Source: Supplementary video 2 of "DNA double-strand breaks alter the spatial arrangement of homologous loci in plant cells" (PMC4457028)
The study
The authors use live imaging of Arabidopsis thaliana seedling roots to follow where the two copies of one chromosomal site (homologous loci) lie in the nucleus, in normal growth and after DNA damage.

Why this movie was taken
It is part of the basic description of undamaged roots, before any irradiation or drug. It follows an interphase nucleus in the meristematic zone of the root; a companion movie shows the elongation zone. The plant expresses lacO/LacI-EGFP: an array of lacO sequences is inserted at one site, and LacI-EGFP (green) binds it, so the tagged homologous loci appear as bright green dots in a nucleus. There is no other colour. Seedlings were imaged 5 days after germination on a spinning-disk confocal, in z-stacks with 0.5 µm steps, every 10 min for 60 min (7 frames). Single panel, with no printed clock or scale bar; whether frames are projections or single planes is not stated.

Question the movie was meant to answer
How do the positions of the two tagged loci, and the distance between them, behave over time in an interphase nucleus?

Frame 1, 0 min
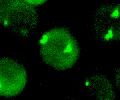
Each root meristem cell carries two copies of every chromosome, one from each parent, and in an interphase nucleus these occupy separate territories, with the nucleolus taking up much of the centre. LacI-EGFP binds the lacO array inserted at one site, so each homologous copy shows as a bright focus, while unbound LacI-EGFP fills the nucleoplasm and outlines the nucleus. In other work on Arabidopsis somatic nuclei, homologues are mostly unpaired, and interphase chromatin jiggles within a confined volume because it is a tethered, crowded polymer. The movie asks how far these two loci wander, and whether they approach or separate, over an hour without DNA damage.

The central nucleus is round and intact, with no condensed chromosomes, as expected in interphase. Its two loci are clearly unpaired, about two-thirds of a nuclear diameter apart: one sits at the nuclear edge, the other inside the opposite half. Both foci are elongated or lobed, perhaps because the array is stretched or because replicated sister copies lie slightly apart; one frame cannot decide. The dimmer middle of the nucleoplasm is probably the nucleolus excluding LacI-EGFP. A neighbouring nucleus also shows two separated loci, and the diffuse pool varies between cells, probably reflecting different expression levels or focal depth.

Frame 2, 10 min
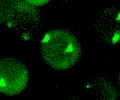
The two homologous loci hold their places in the central nucleus, so over ten minutes the chromatin around them behaves as constrained rather than free to roam. Both foci move along with the nucleus, and their separation stays at about two-thirds of its diameter; one is still at the periphery and the other inside the opposite half. Within the nucleus both shift slightly the same way, by only a few percent of its diameter, as a small tilt or change of depth could produce; turning in the image plane would move them in opposite directions. Tethering within chromosome territories, perhaps with contacts at the envelope, would explain this stability. The peripheral focus looks more compact and its lobes less distinct, but the inner focus also shrinks and the nucleoplasm dims by about a fifth, so a depth change or bleaching is likelier than flexing of the array.

Neighbouring nuclei shift the same way by unequal amounts, furthest in the cell on the right, where both loci travel together, and they dim as well. Root growth or sample drift probably carries the cells, with nuclear rotation possibly adding to it, so only position relative to each nucleus reports chromatin movement.

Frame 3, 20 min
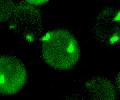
Both homologous loci still hold their territories in the central nucleus: one remains at the nuclear edge and the other inside the opposite half, at roughly two-thirds of a diameter apart. Any slight widening is within what array shape or focus could produce, so there is no sign of pairing.

What changes is the form of the foci. The inner one loses its sideways lobe and becomes elongated along one side of the nucleus, while the peripheral one stretches and juts slightly past the nucleoplasmic outline. The tagged chromatin probably flexes or turns locally while its wider position stays constrained; replicated sister copies shifting slightly would look similar. The jutting focus may reflect a small envelope bulge or a different depth.

In the upper-left neighbour, both loci shift together with their spacing almost unchanged, whereas the lower-left nucleus moves the other way. Nuclei are therefore not simply sharing one drift; individual nuclear movement or tissue deformation probably contributes. The lower-right focus fades as its nucleoplasm brightens, most likely a depth change.

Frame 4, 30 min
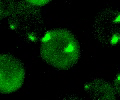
The two homologous loci remain unpaired and in their own territories in the central nucleus, still about two-thirds of a diameter apart after half an hour. Chromatin here appears to be flexing locally without travelling: the inner focus regains a lobe pointing toward the nuclear centre, undoing the elongation seen at 20 min, while its position barely shifts. Such reversibility fits a tethered polymer whose array, or replicated sister copies, turns and stretches within a small volume, though changing depth could contribute.

The peripheral locus stays at the edge but juts less as the nucleoplasmic outline beside it extends slightly outward, so the earlier protrusion was probably a transient matter of nuclear shape or focus.

In the upper-left neighbour one locus moves away from its nearly stationary partner, widening their spacing slightly. The lower-right focus sharpens again, supporting a depth change rather than lost LacI-EGFP binding. The lower-left locus disappears as its nucleus moves outward, probably leaving the field or focal plane.

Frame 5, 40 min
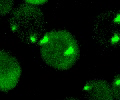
The two homologous loci stay unpaired in the central nucleus and separate slightly, to just over two-thirds of its diameter. Both contribute about equally: the peripheral locus slides along the nuclear edge, while the inner one shifts by about a twentieth of the diameter within its own half, its lobe still pointing inward. Relative to the nuclear outline, both loci shift the same way, which simple in-plane rotation would not produce; slight nuclear tilt or reshaping probably adds to local chromatin motion. The change is small enough to be constrained jiggling rather than directed separation.

The peripheral focus again juts past the nucleoplasm, so the protrusion at 20 min was not a single passing event: this locus probably lies against the envelope, where small shape or depth changes repeatedly expose it.

In the upper-left neighbour, both loci travel together with unchanged spacing, so its earlier widening has not continued. The lower-left nucleus keeps moving outward while the right-hand loci barely move, again showing that nuclei shift individually.

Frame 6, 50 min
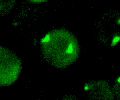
The central nucleus keeps its two homologous loci unpaired. The distance between them returns to its earlier value, about 6% shorter than at 40 min, but the imaged outline of the nucleus narrows by about 5% as well, so relative to its diameter they stay just over two-thirds apart. A slightly different optical slice of the nucleus could explain both changes; the return is compatible with constrained jiggling and gives no sign of continued separation.

The inner focus loses most of its inward lobe and elongates along the nuclear side, much as at 20 min. The tagged array, or its replicated sister copies, may be alternating between local conformations or orientations without changing territory, though a new depth could also reveal a different part of it.

In the upper-left neighbour, both foci and the diffuse nucleoplasmic LacI-EGFP almost vanish together. LacI release from lacO should have left a diffuse pool, so this nucleus has more likely moved out of the imaged depth. The lower-right nucleoplasm dims too, and one locus of the right-hand neighbour is nearly lost at the edge of the field, so the depth probably shifted for the tissue as a whole. Movement in depth also means that spacing seen in the image may miss part of the true distance between loci.

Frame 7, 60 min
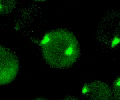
The central nucleus ends the hour with its homologous loci still unpaired, at about two-thirds of its diameter apart, much as they began. The peripheral locus moves with the nucleus and keeps its place at the edge, while the inner one shifts a little, almost at right angles to the line between them, so their spacing barely changes. The inner locus finishes about 7% of a nuclear diameter from where it started relative to the outline, which slight nuclear tilt could produce. Its focus shortens and becomes more compact, with an inward lobe again, while the peripheral one stays elongated. Repeated changes in shape with such small displacement fit tethered chromatin flexing locally, though depth changes may contribute and ten-minute sampling would miss faster jiggling.

In the right-hand neighbour, the locus that was fading at 50 min is gone while its partner stays bright; it lay at the edge of the field, so it has probably left the view or the imaged depth. The faint upper-left nucleus regains traces of nucleoplasmic LacI-EGFP and of its foci, supporting movement in depth over loss of binding. Over this hour, the central nucleus shows constrained positions and no pairing; one nucleus cannot establish how general that is.

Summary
Arabidopsis root meristem nuclei hold the two homologous copies of a chromosome in separate territories, where crowding and tethering limit chromatin movement. LacI-EGFP bound to lacO marks one site on each copy, while the unbound pool fills the nucleoplasm.

The central nucleus stays round and in interphase from 0 to 60 min. One locus remains at its edge and the other inside the opposite half, about two-thirds of a nuclear diameter apart, with a slight widening at 40 min. The inner focus alternates between lobed (0, 30, 40 min) and elongated (20, 50 min) forms, then is more compact at 60 min. The tagged chromatin may flex or turn locally without changing territory, although depth changes could add to this.

Neighbouring nuclei shift by different amounts. The lower-left nucleus moves outward from 10 min on, by over a third of a nuclear diameter. At 50 min the upper-left nucleus almost vanishes and the lower-right nucleoplasm dims, probably because the imaged depth shifted. Tissue growth, drift and individual nuclear movement could all contribute.

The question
The two loci keep nearly constant positions within the central nucleus, without pairing or lasting separation. Their separation stays between about 0.64 and 0.71 of its diameter in all seven frames, and the distance gained at 40 min is lost by 50 min. Within the outline, both drift slightly one way until 20 min and then back the other way, which looks more like slight nuclear tilt than independent travel. This fits constrained chromatin motion. EGFP can dimerise and pull repetitive operator arrays together (PMC6811650), yet these arrays stay apart.

The movie answers the question clearly for this nucleus in the image plane at ten-minute intervals, but only partly for meristem nuclei in general. Depth is unresolved, so true distances could differ, and faster motion would be missed. Neighbours leave the field or focus too often to serve as full replicates. In the authors' companion movie of a meristem nucleus that goes on to divide, two foci lie only about an eighth to a quarter of a diameter apart, so spacing probably differs widely between nuclei.

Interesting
1. The foci change shape repeatedly, most clearly the inner one at 20, 30 and 50 min. Replicated sister copies may separate and rejoin, or one array may bend; sister arms are often apart in fixed Arabidopsis 4C nuclei (PMC4230181). I am moderately sure of the change, unsure of its cause, because the focus cores are saturated and depth varies. Faster 3D imaging with an S/G2 marker would test whether lobes appear only after replication.

2. One locus stays at the nuclear edge all hour and sometimes juts past the nucleoplasm. It may be tethered to the envelope, but chance position plus slow motion would look similar; confidence is low. CRWN1 and CRWN4 are needed for specific chromatin positioning at the Arabidopsis nuclear periphery (PMC6492433), so an envelope marker, many nuclei and *crwn* mutants would test this.

3. Nuclei move unequally: the lower-left one travels far while the central one stays nearly still. This could be cytoskeletal nuclear movement or uneven tissue growth. I am confident of the unequal shifts, not of the cause. A plasma-membrane marker would separate the two, and actin disruption would test for active transport.

